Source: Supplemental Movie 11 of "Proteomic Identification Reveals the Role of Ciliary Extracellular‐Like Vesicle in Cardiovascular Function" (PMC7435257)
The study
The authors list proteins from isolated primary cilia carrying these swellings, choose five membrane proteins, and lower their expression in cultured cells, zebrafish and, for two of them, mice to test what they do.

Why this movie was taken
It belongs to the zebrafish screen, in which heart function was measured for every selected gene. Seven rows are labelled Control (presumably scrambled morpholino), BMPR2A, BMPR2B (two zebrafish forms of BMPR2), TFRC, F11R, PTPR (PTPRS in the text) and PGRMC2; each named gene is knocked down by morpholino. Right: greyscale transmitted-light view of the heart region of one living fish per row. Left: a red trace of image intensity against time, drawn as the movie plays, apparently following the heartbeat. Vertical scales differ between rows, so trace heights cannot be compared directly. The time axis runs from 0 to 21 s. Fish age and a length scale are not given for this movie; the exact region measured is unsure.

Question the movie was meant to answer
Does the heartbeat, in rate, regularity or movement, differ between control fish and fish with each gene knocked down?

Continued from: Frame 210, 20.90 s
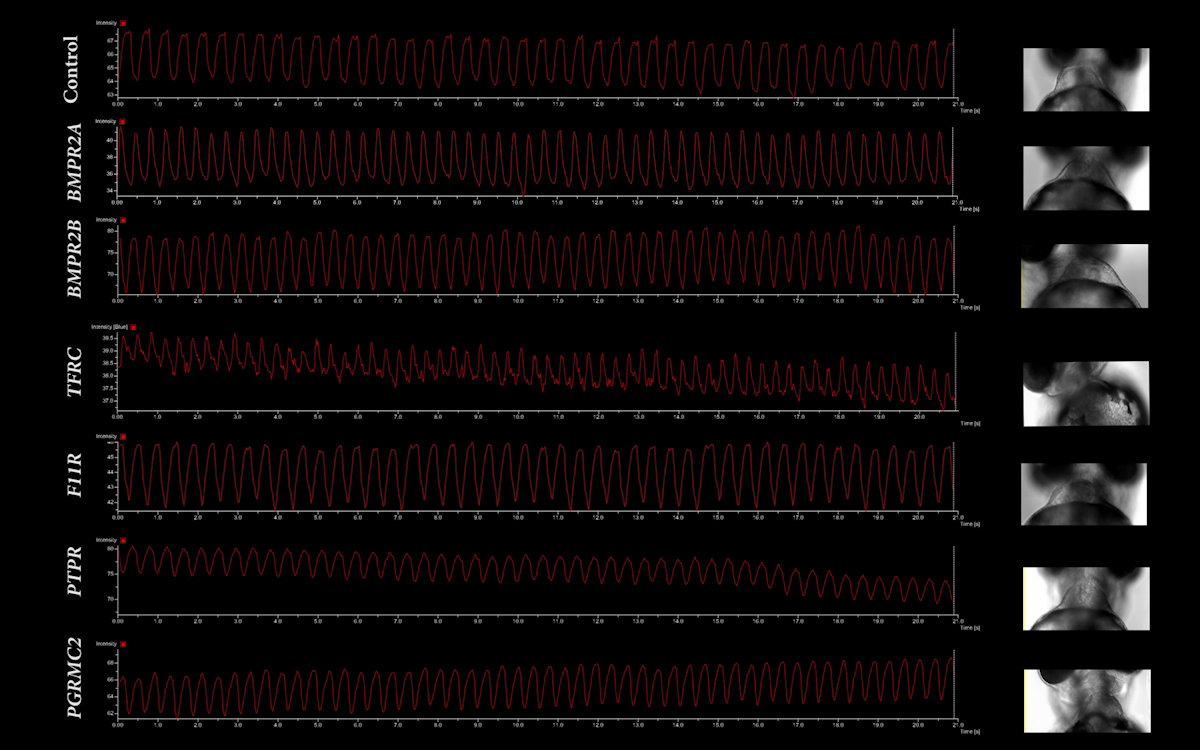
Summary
The young zebrafish heart is a two-chambered pump. Pacemaker cells at its venous inflow normally start each beat, which passes through the atrium to the ventricle. Moving walls and blood change the transmitted light, so the trace follows the beat's mechanical result, not its electrical cause. In every heart view two neighbouring zones brighten and darken in turn at the trace's rate, probably atrium and ventricle.

All seven hearts were beating by 2.70 s, and none convincingly stopped, skipped or gave an early beat before 20.90 s. Each kept its own rate: control near 128 beats per minute (about 45 cycles), F11R about 132, PTPR about 142, PGRMC2 about 154, the BMPR2 hearts about 157 (55 cycles) and TFRC about 178 (62 cycles). TFRC, PTPR and PGRMC2 quickened by about 3–5%.

Signal level wandered more than timing. TFRC sank through most of the recording, PTPR fell from about 16 s and PGRMC2 rose slowly. These three fish also shifted slightly or changed focus, which is a likelier cause than failing muscle. Two recordings repeat: F11R is one clip of about 7.4 s shown almost three times, and BMPR2B restarts near 19.2 s. The odd intervals at those joins are not heart events.

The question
The movie answers partly. Rate differs between these fish: all the knockdown hearts except F11R beat clearly faster than the control, TFRC the most. This is readable by 5.40 s and keeps its order at 10.80, 16.20 and 20.90 s. Regularity does not visibly differ: away from the joins, beat spacing varies by only about 0.01–0.02 s in every row, and no part of any heart view beats at half rate, so no arrhythmia or two-to-one block appears. For F11R this rests on only 7.4 s of independent recording.

Movement can be compared only in kind: both zones alternate in every fish. Its size cannot, because vertical scales, pose and the sampled region differ, and the views do not give wall displacement or stroke volume. With one fish per gene and no stated age or temperature, the rate differences cannot be assigned to the knockdowns. In the paper's Movie 12, another F11R knockdown recording beats near 130 and a PGRMC2 knockdown near 155, against a control near 124, so those two rates recur.

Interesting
1. The TFRC heart is the fastest. Poor iron uptake could cause anaemia and a compensatory rise in rate, but stage or temperature could do the same. Confidence in the cause is low. Counting beats in stage-matched siblings at fixed temperature, with haemoglobin staining and *tfr1a* mRNA rescue, would test it.

2. Beat shape differs: control peaks are broad-topped, while BMPR2A has narrow peaks and broader troughs. The paper's Movie 9 shows what appear to be the same fish and marks the BMPR2A and BMPR2B hearts as looped to the right, TFRC and PGRMC2 as midline, and the others as normal. With that layout, the control trace brightens with the ventricle's side and BMPR2A with the atrium's side, so BMPR2A probably reports the other chamber, not an altered contraction. Separate traces from each chamber, with calcium imaging, would settle it.

3. Several hearts, including the control, speed up slightly as they are watched. Warming under the lamp or recovery from handling or any anaesthetic could do this. Confidence in the trend is good, but not in its cause. Recording for several minutes at controlled temperature would show whether the rates converge.

